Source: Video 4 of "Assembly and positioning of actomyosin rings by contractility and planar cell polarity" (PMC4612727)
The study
The authors use live imaging, drugs, a polarity mutant and physical modelling to ask how the ring of actin and myosin in the cortex of notochord cells is assembled and positioned in embryos of the sea squirt Ciona. The notochord is a single file of post-mitotic cells that lengthen along the anterior-posterior axis. Earlier work described a ring around the circumference of each elongating cell, in the basal cortex at the equator.

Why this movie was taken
It is a long-term recording of notochord cells kept in blebbistatin, a myosin II ATPase inhibitor (100 µM in the methods). The cells express mCherry-UtrCH, which binds actin filaments (shown in grey; brighter means more actin). Single panel; images in the paper are maximum projections of confocal stacks. One frame every 3 min; the printed clock runs from 1 to 244 min, apparently time in the drug. Anterior is left in the matching figure panel, where scale bars are 10 µm; the bar in the movie itself is not defined.

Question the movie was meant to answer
How does the distribution of cortical actin in these cells behave over several hours of myosin II inhibition?

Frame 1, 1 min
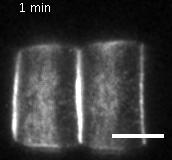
Two notochord cells lie end to end, each still shorter along the embryo's axis than it is across, so most of their elongation is probably ahead. Each has flat lateral faces pressed against its neighbours and a basal surface wrapping its circumference. Actin filaments in the basal cortex normally gather with myosin II into an equatorial ring. Such a ring is thought to squeeze the girth and so help drive lengthening, because cell volume must be conserved. Blebbistatin blocks myosin's ATPase, leaving it unable to pull on actin productively, so the film asks whether contractility is needed to keep actin concentrated and in place.

At 1 min the cortex is still patterned. mCherry-UtrCH marks a broad, mottled actin band around each cell, with matching bright arcs where the basal cortex is seen edge-on and actin-poor cortex toward the next junction. Both bands sit a little off the equator, toward the anterior if the movie follows the figure's orientation. The basal outline bows gently outward with no furrow, so there is no sign of strong constriction.

Lateral faces are richest in actin. The dimmer posterior one may have only one labelled cell contributing. This is effectively the starting state, since the drug has probably had little time to act.

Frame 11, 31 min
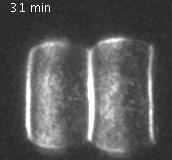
With myosin II inhibited, both cells keep their actin band, but it creeps toward the anterior side (if the figure's orientation holds). Measured against each cell's own lateral faces, the band's centre slides gradually from roughly 40% to a third of the cell length, and the bright basal arcs move with it. Because both cells do this together, it reads as a directed bias rather than fluctuation. Notochord cells are planar polarised, so probably a polarity cue favours anterior actin, and weakened contractility no longer balances it by drawing cortex toward the equator. Local actin turnover or residual cortical flow could each move the band.

The cells do not lengthen, and their basal surfaces bulge slightly more beneath the band, deepening the notch at the shared junction. That fits internal pressure pushing against a poorly constricting cortex. Posterior cortex stays sparse, with scattered actin puncta. Brightness is unreliable here because the display level varies between frames.

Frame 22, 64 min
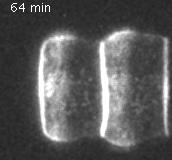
With myosin II still inhibited, both cells keep shifting basal actin toward the presumed anterior, and the band now almost abuts the anterior lateral face. Its centre moves from about a third to a quarter of the cell length, and its posterior edge retreats from just short of the equator to about 35%. The band narrows as it moves rather than spreading, so actin can stay concentrated with myosin impaired, but its equatorial position is lost.

In the more anterior cell, actin gathers into a dense patch that begins to close on the lateral face by about 52 to 55 min, wavers at 58 min and lies close to it by 64 min. Residual cortical flow could carry it there; so could disassembly behind and assembly ahead. Actin in untreated notochord cells flows at roughly 30 to 40 nm per second (PMC3913557), too fast to follow at one frame every 3 min, so this recording cannot separate the two.

Neither cell lengthens appreciably. Their basal surfaces bulge under the band and stay flatter posteriorly, so this actin is probably not constricting the girth effectively. Posterior cortex retains only scattered puncta, whose shuffling shows no clear direction.

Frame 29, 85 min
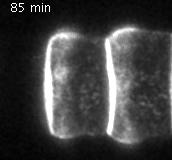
With myosin II still inhibited, both cells lose actin from the band as it narrows against the presumed anterior lateral face. The band's centre now barely moves, staying about a quarter of the way along each cell, but its posterior margin still recedes, from about 35% to under 30% of cell length. Its actin signal above the posterior cortex falls by more than a third in the anterior cell and by roughly a quarter in the posterior one. The sparse posterior cortex keeps the same level after 67 min, so fading of the whole display does not explain this. The anterior lateral face brightens and thickens over the same minutes. Some band actin may be joining it, though its signal is partly saturated, and net disassembly would also fit.

Inside what remains, actin keeps remodelling. The anterior cell's dense patch loosens, spreads along the circumference, merges with the lateral-face signal at 79 min, then reappears as a separate clump by 85 min. This argues against one patch being carried steadily; local assembly and disassembly probably contribute, though brief cortical movements could too.

Actin puncta flicker near the equator in both cells, but they do not build a new ring there. Neither cell clearly lengthens, and both still bulge beneath the displaced band, consistent with weak constriction.

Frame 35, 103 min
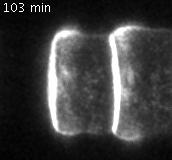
Both cells have now largely stopped moving their actin band and hold it beside the presumed anterior lateral face. Its centre stays about a fifth to a quarter of the cell length behind that face, with no steady drift in either direction. The band neither merges into the junction nor returns to the equator. With myosin II impaired, this off-centre position therefore looks like a near-steady state, probably where an anterior bias is balanced by actin turnover or resistance near the cell's edge.

The plateau is not a frozen cortex. The anterior cell's clump weakens and stretches around 94 min, then compacts again in almost the same place. The posterior cell's fairly even band breaks into circumferentially elongated clumps by 103 min. Such reshaping in place fits local assembly and disassembly, with small cortical movements also possible.

Puncta and brief fine strands come and go in the sparse posterior cortex without building a second ring. The anterior cell's length and girth are essentially unchanged; the posterior cell's far face leaves view, so its length cannot be judged.

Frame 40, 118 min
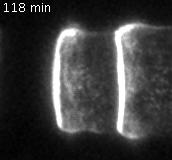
Both cells keep their actin band parked beside the presumed anterior lateral face, so the plateau now extends to nearly two hours with myosin II inhibited. The basal arcs hold their distance from that face. The anterior cell's surface signal looks a little broader toward the equator at 118 min, but that is within its usual variation and is not yet a return.

Filaments inside the band continue to rearrange within minutes. The anterior cell's compact clump is gone by 106 min, replaced by diffuse, circumferentially elongated actin. A bright punctum stands out at the band's posterior edge at 112 min and has faded markedly by 115 min. The posterior cell's separate clumps blend into a more even band by 109 min. The band thus outlasts its visible parts, which favours a persistent zone of local assembly and turnover, probably polarity-biased, over one stable bundle, though small cortical movements or focus changes may contribute.

Equatorial puncta still build no second ring, and the anterior cell neither lengthens nor narrows appreciably.

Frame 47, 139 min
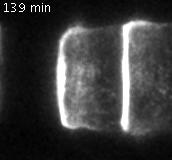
The two cells now part company: the anterior cell adds basal actin and spreads it back toward the equator, while the posterior cell's old band fades where it lies. In the anterior cell, actin first condenses again close to the presumed anterior face, forming a streak at 127 min less than a fifth of the way along the cell. By 133 min it has spread into a broader, diffuse band centred near 30%, and its posterior margin reaches about 40% at 139 min. Its signal above the posterior cortex nearly doubles from 118 to 139 min, so new filaments must be gathering on the visible surface; existing actin is not merely relaxing backward.

The posterior cell's band stays within about a quarter of the cell length of its anterior face, and its contrast drops to roughly half. Net disassembly of the displaced band is the simplest reading, although part of that cell is out of view and rolling could contribute. One cell rebuilds while its neighbour is still losing actin, so the bath concentration of the drug cannot alone set the timing.

The edge-on basal arcs shift much less. The notch at the shared junction becomes shallower, so bulging beneath the band has probably eased. The anterior cell neither lengthens nor clearly narrows, and I see no evidence that effective constriction has resumed.

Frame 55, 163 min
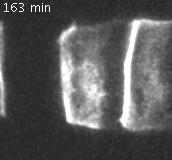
Both cells now rebuild a basal actin band nearer the equator, so the anterior parking was a long pause and not an end state. In the anterior cell, the band widens until its posterior margin moves from 40% to nearly 60% of cell length. Actin then thins just behind the presumed anterior face, leaving a strip against that face and a separate dense zone farther back at 160 to 163 min. The centre goes from 30% to almost 40%, and the signal on this surface is now about three times its level at 115 min. In the posterior cell, where the old band had faded, a faint patch appears by about 151 min and becomes a broad band reaching past 50% by 163 min.

The gain in actin and the fade before it favour fresh assembly in a more equatorial zone over an intact band sliding back. In a companion recording of a blebbistatin-treated cell, the displaced band likewise fades by about an hour and a separate equatorial band appears by about 80 min. Cortical flow or rolling could still contribute. Partial recovery of myosin is possible too: 50 to 100 µM blebbistatin precipitates toward about 9 µM within two hours (PMC4886532).

The rebuilding is uneven around the girth: one basal arc extends toward the equator while the opposite one stays at the anterior corner. The shared junction tilts and the anterior cell shortens slightly through its middle, without a furrow, so effective constriction is not evident.

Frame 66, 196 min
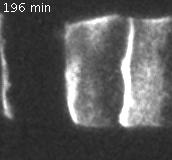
The anterior cell loses most of its rebuilt surface band, while the posterior cell's band strengthens. The anterior cell's dense clump persists through 175 min and breaks into puncta by 181 min. The surface signal then drops sharply between 187 and 190 min and is under half its earlier level by 193 min. The posterior cell's broad band brightens at the same step, so display level cannot explain the contrast. A loss this abrupt could be rapid disassembly, but a slight roll of the cells or a change of focus is equally possible, because their outlines shift at the same moment.

The lagging side of the band does reach the equator. In the anterior cell, the basal arc held at the presumed anterior corner at 163 min extends back along the cell by 181 min and is strongest near mid-length by 190 to 196 min, while the opposite arc weakens. The corresponding arc in the posterior cell also leaves its anterior face.

The posterior cell's surface band peaks in reach at about 181 to 187 min, when its posterior margin lies near 60% of the cell's original length. By 196 min that margin has edged back to about half, a tentative sign of renewed anterior movement.

The shared junction grows wavier, suggesting uneven tension or pressure. The anterior cell is slightly shorter through its middle, so there is still no sign of productive constriction.

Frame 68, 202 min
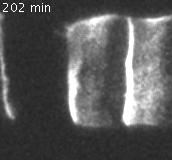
The two cells differ over these six minutes: the anterior cell keeps its basal arc near the equator, while the posterior cell's band creeps anteriorly. The clearest change is mechanical: their shared lateral junction straightens. It still bows into the anterior cell at 199 min, but the bulge has largely flattened by 202 min. The pressure or tension difference across the junction has probably evened out, though a slight roll or shift of the cells could contribute. The anterior cell regains a little length through its middle as the bulge goes, so the shortening I noted at 196 min was at least partly junction bowing rather than a change in the whole cell.

In the anterior cell, the equatorial basal arc becomes more compact near mid-length, with denser surface actin beside it and a fairly sharp posterior margin. Around the rest of the visible girth, actin stays faint and diffuse.

The posterior cell's broad band remains patchy as its clumps rearrange, consistent with ongoing turnover. Its posterior margin, at about half the original cell length at 196 min, lies nearer 45% at 202 min. The junction is moving toward it, so the step is small and needs later frames to confirm. No furrow suggests effective constriction in either cell.

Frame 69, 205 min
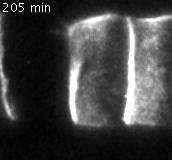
Both cells keep relaxing their shared lateral junction over these three minutes. The remaining kink that pushed into the anterior cell smooths out, and the junction now bows very slightly into the posterior cell. Its two ends, where it meets the basal surface, barely move, so the anterior cell gains a little length through its middle without elongating as a whole. This supports a shift in the pressure or tension balance between neighbours, although a small roll of the cells remains possible.

In the anterior cell, the equatorial basal arc becomes smoother and more continuous around mid-length, while the clump beside it spreads into fainter, diffuse actin. Filaments may be consolidating along that edge, or this may be ordinary turnover; one frame cannot distinguish them. The opposite arc stays weak and the posterior cortex stays sparse.

The posterior cell's broad band reshuffles its clumps, and its surface actin is no longer equatorial: it is centred at just under 30% of the original cell length, with a posterior margin near 45%. That continues the slow retreat since about 187 min. Only the anterior cell's basal arc therefore stays near the equator, still without a complete ring or furrow.

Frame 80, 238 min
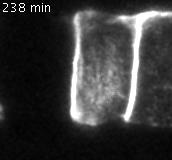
The posterior cell moves its surface actin band anteriorly a second time and then loses it; only the anterior cell visibly makes another. The posterior band's rear margin retreats from about 45% of the original cell length at 205 min to 30% at 217 min and 20% at 223 min, and its signal falls about fourfold, much as the first band shifted and faded. The shared junction bows toward the band at the same time, but the margin retreats in the opposite direction, so bowing alone does not explain the narrowing. The anterior cell's faint older patches also shrink toward its anterior face.

From 232 min, mottled circumferential strands gather around the anterior cell's equator while the posterior cell stays sparse, so display level alone cannot explain the difference. Loss before reappearance favours fresh assembly over sliding of an intact band, though rolling could bring other cortex into view. The edge-on actin does not match the new band: it is strongest at the anterior corner on one side and beside the shared junction on the other, so a complete equatorial ring is not evident.

The shared junction bows strongly into the posterior cell by 217 to 226 min, then straightens as actin fans out at one basal end. The earlier relaxation was therefore passage through a straight shape, probably reflecting continuing pressure or tension imbalance. The anterior cell rounds up temporarily, and its middle lengthens and shortens again with the bowing, without sustained elongation.

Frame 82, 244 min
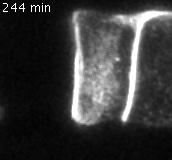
The anterior cell gathers its newly formed actin into a more coherent equatorial band, while the posterior cell's cortex stays sparse. Scattered strands first thicken into uneven clumps at 241 min. By 244 min they merge into a mottled band centred just short of mid-length, with a clearer posterior margin, and the fine strand reaching toward the shared junction is gone. Local assembly within the band and loss behind it would explain this, though residual contraction could also gather filaments.

The band now curves at one end into the basal arc at the presumed anterior corner, and its other end leans faintly toward the actin beside the shared junction. My earlier mismatch between band and arcs may therefore partly reflect an oblique, incomplete ring.

The basal surface still bulges beneath the anterior arc, and no furrow forms. The cell shortens by about 7% through its middle in these six minutes, the opposite of what a productive ring should do. After four hours in blebbistatin, the cell can still concentrate cortical actin near the equator, but no band has kept its place or yielded visible elongation.

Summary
Ciona notochord cells normally gather actin and myosin in an equatorial cortical ring thought to squeeze their girth and drive lengthening. Here, with myosin II inhibited, the cells build and lose actin bands in succession. Both begin with a broad band slightly off the equator (1 min). It shifts toward the presumed anterior lateral face, its centre going from about 40% to 25% of cell length by 64 min, then narrows and loses much of its actin. The anterior cell starts gaining actin again at about 127 min, the posterior cell at about 151 min, after its old band has nearly faded. These second bands reach the equator unevenly around the girth (163–187 min). The posterior cell's second band then shifts anteriorly and fades by 223 min; the anterior cell's weakens too. The anterior cell alone assembles a third, oblique band near mid-length (232–244 min).

A polarity bias no longer opposed by contractility probably explains the shifts. Neither cell shows productive constriction: the anterior cell ends about 13% shorter through its middle. Its girth swells by roughly a tenth early on but shows no clear net widening.

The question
The movie answers this descriptively. Under sustained blebbistatin, cortical actin neither simply disperses nor stays fixed: it concentrates anteriorly, fades, reappears nearer the equator and, in the posterior cell, shifts anteriorly again. The first shift is the clearest result, seen in both cells between 1 and 85 min. Frames from 127 to 187 min show rebuilding; 187 to 226 min the second shift and loss; 232 to 244 min the third band. A companion blebbistatin recording shows one such round, with a new equatorial band about 80 min into its clock.

Why bands re-form is unclear. Blebbistatin at 50–100 µM precipitates toward about 9 µM within two hours (PMC4886532), so partial recovery of myosin is possible, but the second anterior shift argues against full recovery. There is no washout or myosin readout. Only two cells are followed, the orientation is inferred, the display offset varies, and a jump at 187–190 min may include rolling or refocusing.

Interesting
1. The neighbours shift their first bands together but rebuild out of step, and only one forms a third band. I am fairly sure of this timing, but not of its cause. Each cell may run its own assembly programme under a shared polarity signal. Prickle is anterior in these cells, and blebbistatin disrupts it inconsistently, while myosin stays anterior after other actin disruptions (PMC4417934). Imaging Prickle with actin in mosaic mutants, and replenishing blebbistatin, would help.

2. Actin fades before it reappears, which suggests that new bands assemble at the equator instead of old ones sliding back. Confidence is moderate, because the anterior cell's first band broadened without a complete gap and the cells may roll. Untreated cortical actin flows at 30–40 nm per second (PMC3913557), too fast for 3-min frames, so photoactivatable actin in full volumes at seconds per frame is needed.

3. The shared junction bows into the anterior cell around 196 min, then into the posterior cell by 217–226 min, as the posterior band collapses toward it. Pressure or tension imbalance between neighbours could do this. The bowing is clear, the cause speculative. Laser cuts, with cell-volume measurement and untreated controls, could test it.

